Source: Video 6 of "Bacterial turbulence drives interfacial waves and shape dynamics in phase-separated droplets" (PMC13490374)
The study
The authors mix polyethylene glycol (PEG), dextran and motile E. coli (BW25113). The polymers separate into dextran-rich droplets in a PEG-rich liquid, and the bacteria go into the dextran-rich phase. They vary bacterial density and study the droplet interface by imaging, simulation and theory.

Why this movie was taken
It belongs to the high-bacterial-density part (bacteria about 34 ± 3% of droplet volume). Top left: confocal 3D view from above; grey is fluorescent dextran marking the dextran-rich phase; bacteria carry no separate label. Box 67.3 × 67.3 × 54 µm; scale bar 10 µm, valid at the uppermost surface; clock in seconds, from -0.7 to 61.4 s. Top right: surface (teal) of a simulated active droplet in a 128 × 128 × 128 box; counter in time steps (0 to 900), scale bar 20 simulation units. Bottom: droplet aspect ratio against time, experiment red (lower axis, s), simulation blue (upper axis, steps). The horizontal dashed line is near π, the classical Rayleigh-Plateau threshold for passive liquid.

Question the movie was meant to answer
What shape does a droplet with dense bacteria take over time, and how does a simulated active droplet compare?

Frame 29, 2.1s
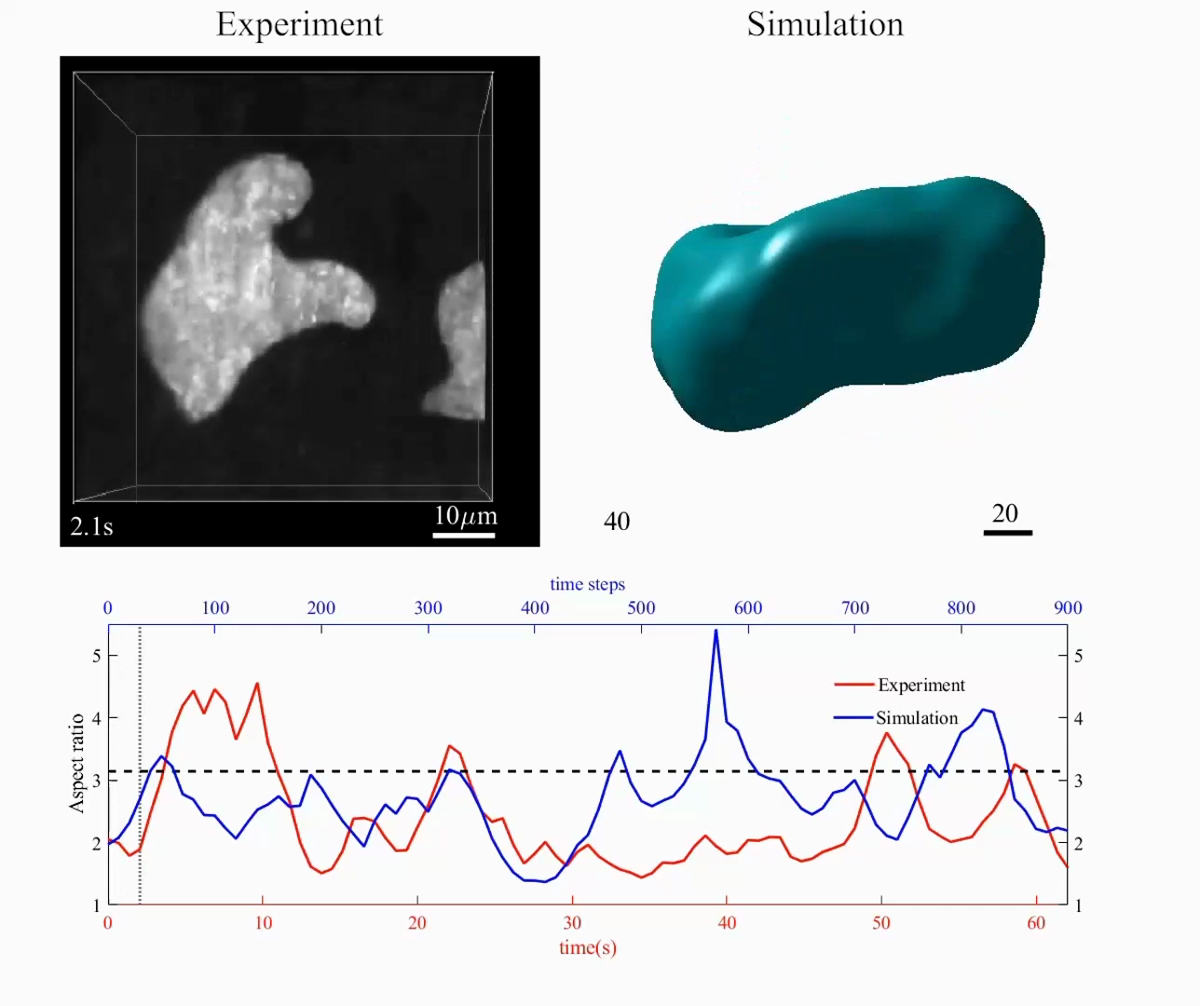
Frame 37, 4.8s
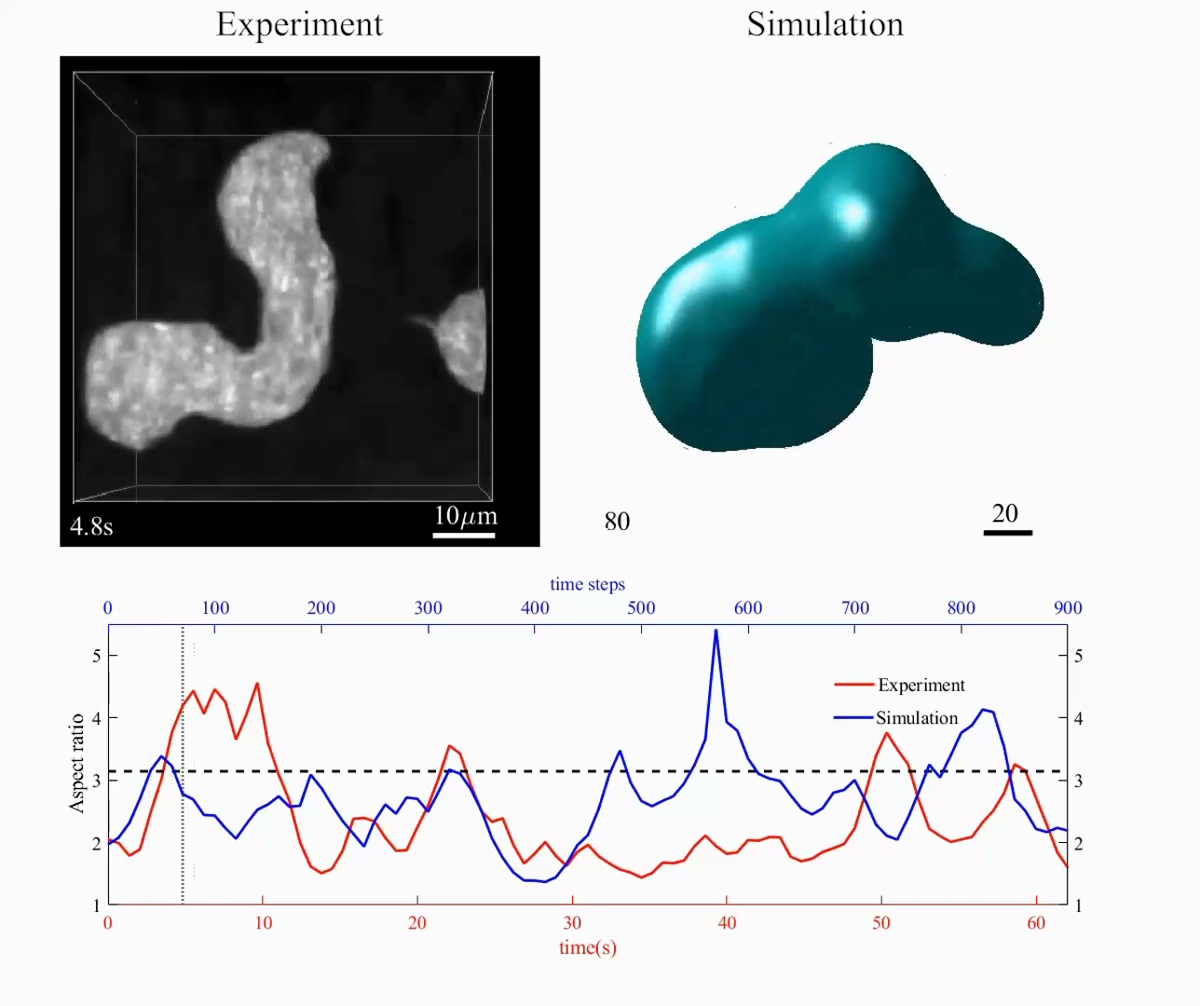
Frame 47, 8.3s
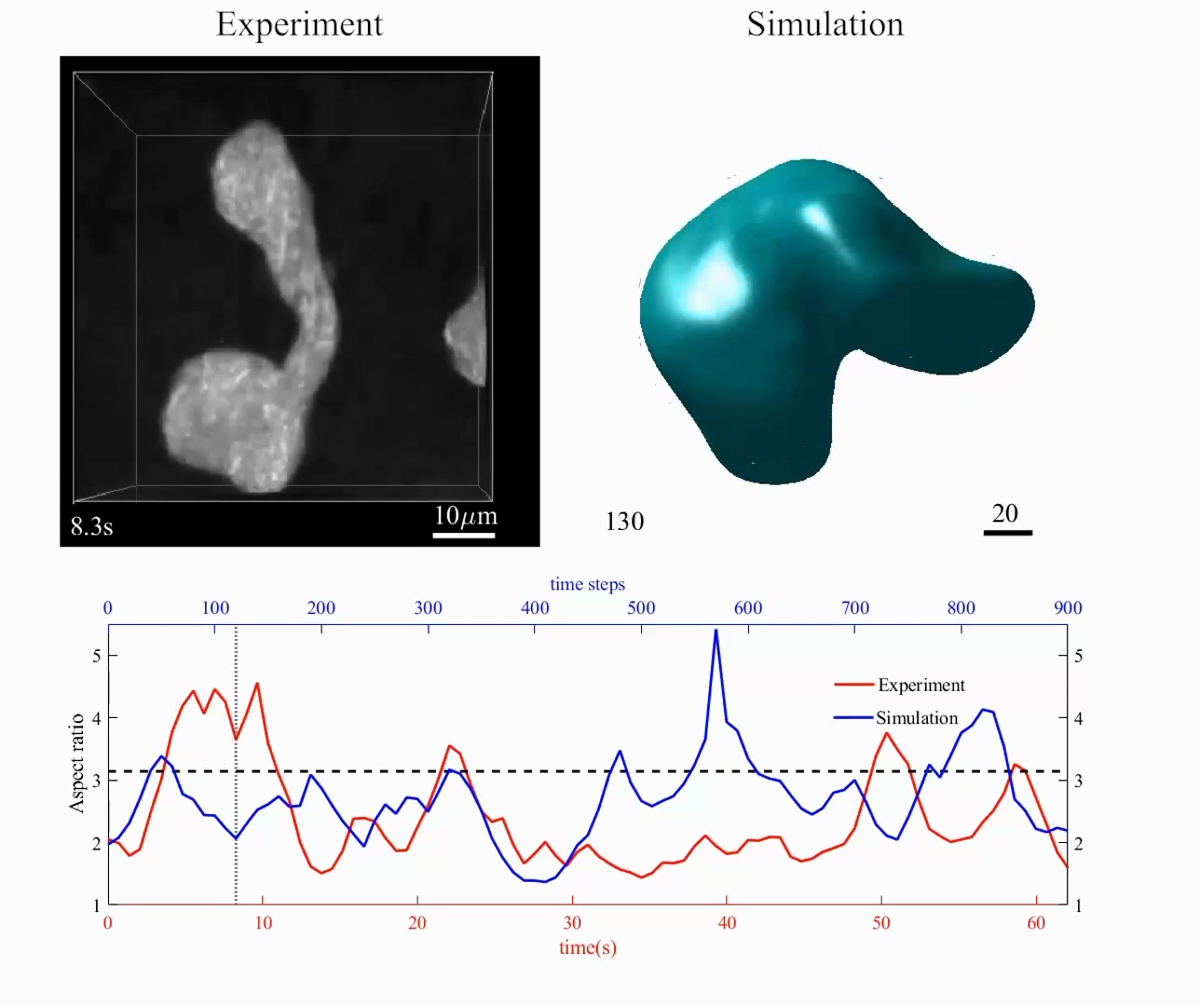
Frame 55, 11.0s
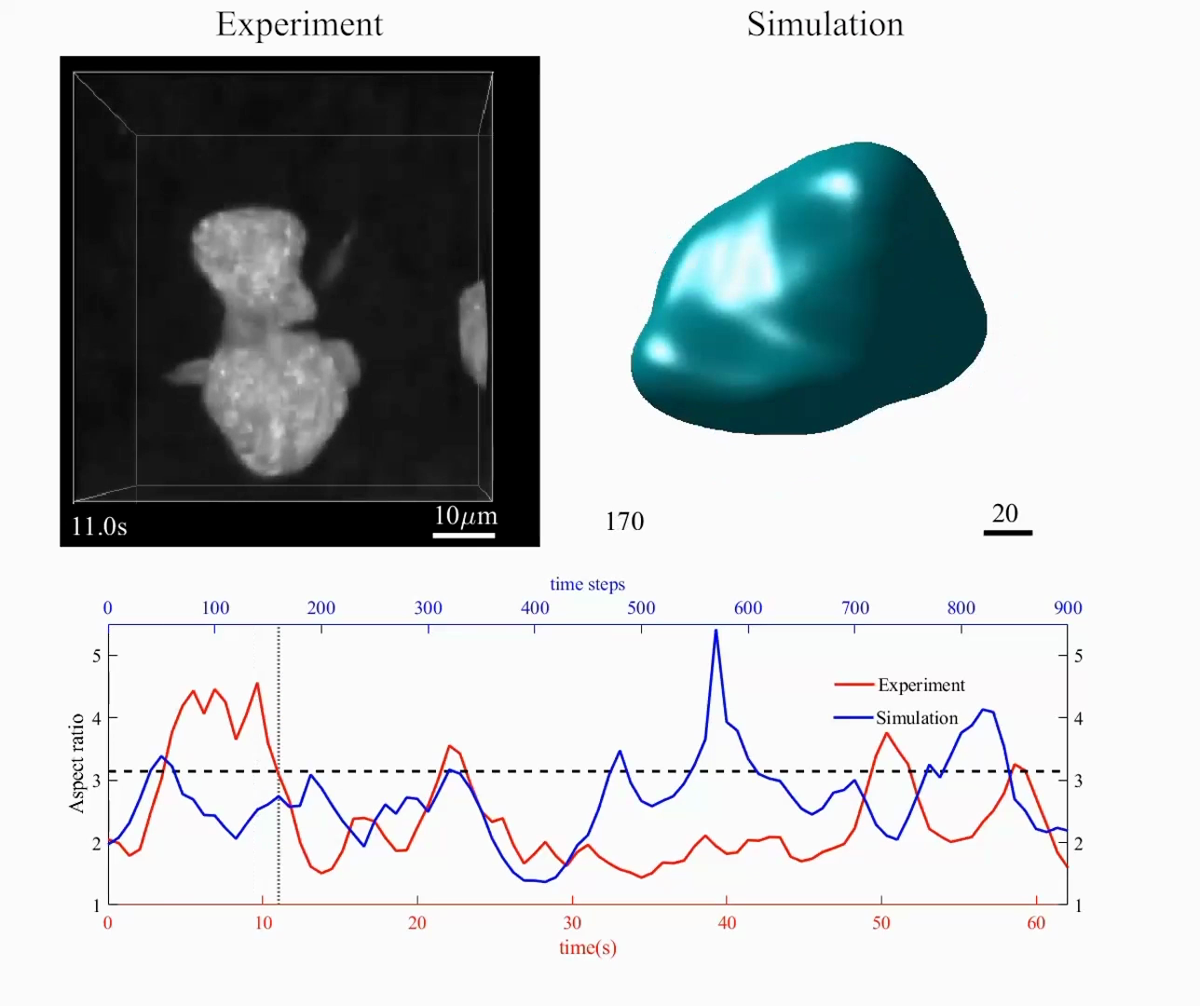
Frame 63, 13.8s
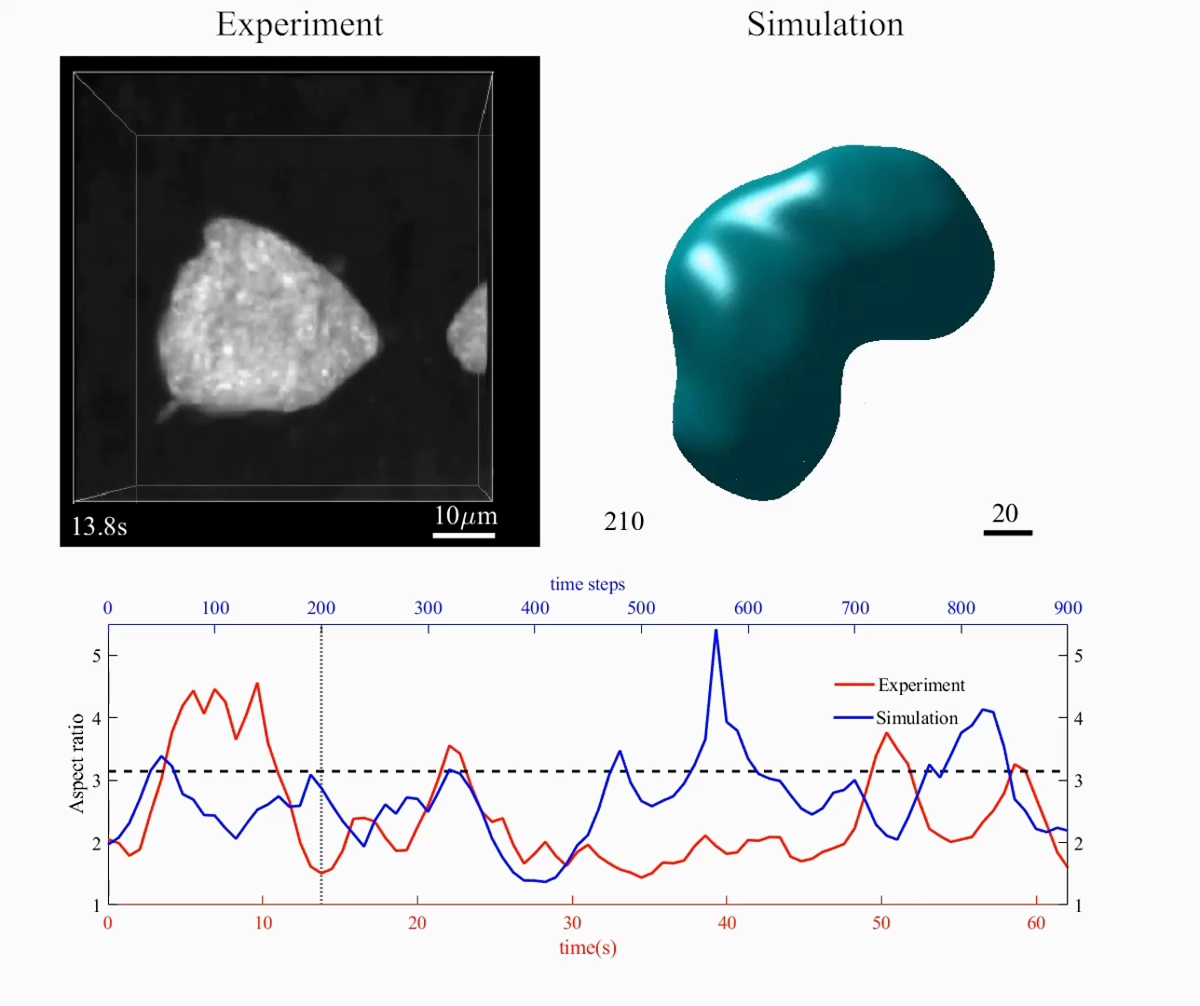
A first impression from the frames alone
A strongly stretched droplet stays above the passive pinching threshold for about 7.5 s; its neck stalls near 5 µm and then refills. Seen: the aspect ratio exceeds π from about 3.5 to 11 s and peaks near 4.5. The shaft thins to about 5-6 µm, stops thinning from 9.0 to 10.3 s, then broadens to over 20 µm by 12.4 s, and the lobes become one body. Established: a passive Rayleigh-Plateau neck keeps draining, and drains faster as it thins. Inference: bacterial flow along the neck may refill it or drive the lobes together, so activity could suppress or reverse pinching. Plain capillary retraction of a dumbbell before it breaks is a real alternative.

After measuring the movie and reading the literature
Stretched bacterial droplet necks, then rejoins without breaking
In one filmed event, a liquid droplet packed with swimming bacteria stretched into a dumbbell whose neck narrowed to roughly 4-5 µm and then widened as the two ends rejoined; the paper already pictures this same event, and whether the bacteria saved the neck was not tested.

The tests that would decide the cause are missing: flow inside the neck, and a non-motile droplet stretched to the same shape. Neither is in these movies, so what follows separates what is seen from what is guessed.

Seen: one droplet crowded with swimming E. coli stretches into a bent column, becomes a dumbbell, and rejoins. The plotted aspect ratio rises above π four times in the movie; in 4 of 4 the droplet stays whole, and 1 of the 4 forms a deep neck. That excursion lasts about 7 s. With the scale bar properly read, the neck narrows from 8.9 µm at 5.5 s to 4.5 µm at 10.3 s, then is 10.3 µm one sample later and 21 µm by 13.1 s.

The reported stall is not there. The neck keeps narrowing at all five thresholds, and at the strictest it speeds up again, reaching 1.9 µm at 10.3 s. The image stamped 8.3 s repeats 7.6 s, which flattens the look of the curve. The clock itself agrees with Supplementary Fig. 29.

Did bacteria prevent pinching? That cannot be told. From the paper's viscosity and tension, a passive droplet this size should relax in about 0.2-0.5 s, so seconds of stretching point to active forcing, in line with jets measured in another droplet. This is inference. Failure to break is a weaker clue: the half-length is only about 2.6 equivalent radii, and a passive dumbbell that short would be expected to pull its ends in (recalled, not looked up). The π line concerns long cylinders, while the plotted ratio is an ellipsoid fit: at 5.5 s the flat outline gives 1.64 while arc length over width is 6.9. The bridge stays dim as it widens, so twisting may exaggerate the jump.

In 5 other movies, viewed as sampled frames, no second neck reversal was resolved (0 of 5), although strong stretching is common. In Movie 8 one arm thins and detaches, which speaks against general protection.

The source paper holds most of this. It states the persistence, Supplementary Fig. 29 is this very event, and its supplement and review file propose neck smoothing by active flow as undemonstrated. Main Fig. 4 and several supplementary figures were not viewed as images. What remains is a neck-width curve for one event. The useful next step is neck radius in the 3D stacks for many events, against shape-matched non-motile droplets.

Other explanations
1. Ordinary end-retraction of a finite dumbbell explains the absence of breakage (about 0.5; compatible with active stretching). For: peak half-length over equivalent radius is only about 2.6, below the passive breakup extension recalled from the literature (not looked up); arc length shrinks from 83 to 50 µm while the neck thins, so the ends were already coming in. Against as the whole story: passive retraction should take a fraction of a second.
2. Twisting brings a sheet into view, so the sudden widening is partly apparent (about 0.25 as a contributor). For: Fig. S29 caption says twisting; the bridge widens 2.3-fold in one step while staying dim (109 against body 144). Against: the narrow neck is dim too (110 against 141); the lobes merge fully.
3. Crowding by cells raises viscosity without motility (about 0.15). Against: tripled viscosity is still too fast. Not excluded.
4. The repeated frame creates the plateau: true for the look of a stall, not for the re-opening.
5. The neck broke and the lobes re-coalesced (about 0.1). Against: a bridge joins the lobes in the viewed images at 9.0, 9.7, 10.3 and 11.0 s. For: at threshold 105 it is down to 1.9 µm, and nothing is seen between samples 0.7 s apart.

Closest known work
Opened: PMC13490374 (source). Same: this event in Fig. S29, persistence above the threshold, and the same proposed mechanism. Left as new: only a neck-width measurement of one event and the observation that it re-opens.
Not opened, listing only: PMC10133263 (active PEG/dextran droplets with kinesin and microtubules, internal vortices); PMC5015911 (2D simulated active droplets with motility- and division-like shapes); PMC6506508 (long-lived passive surfactant threads); PMC12822428 (magnetic suppression of liquid-in-liquid instability). None was tested against this finding beyond its abstract.

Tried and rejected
- First duplicate scan included the simulation panel; redone on the confocal panel.
- First scale-bar readings were wrong; a check is used for all µm values.
- A stall of the neck: rejected.
- A robust slowdown of thinning: dropped, since it fails at threshold 105.
- Other deep necks in this movie: none by the measure that finds the known one.
- Movie 7 for neck timing: too coarse.
- Earlier wording that activity is shown to slow the neck: withdrawn to inference.

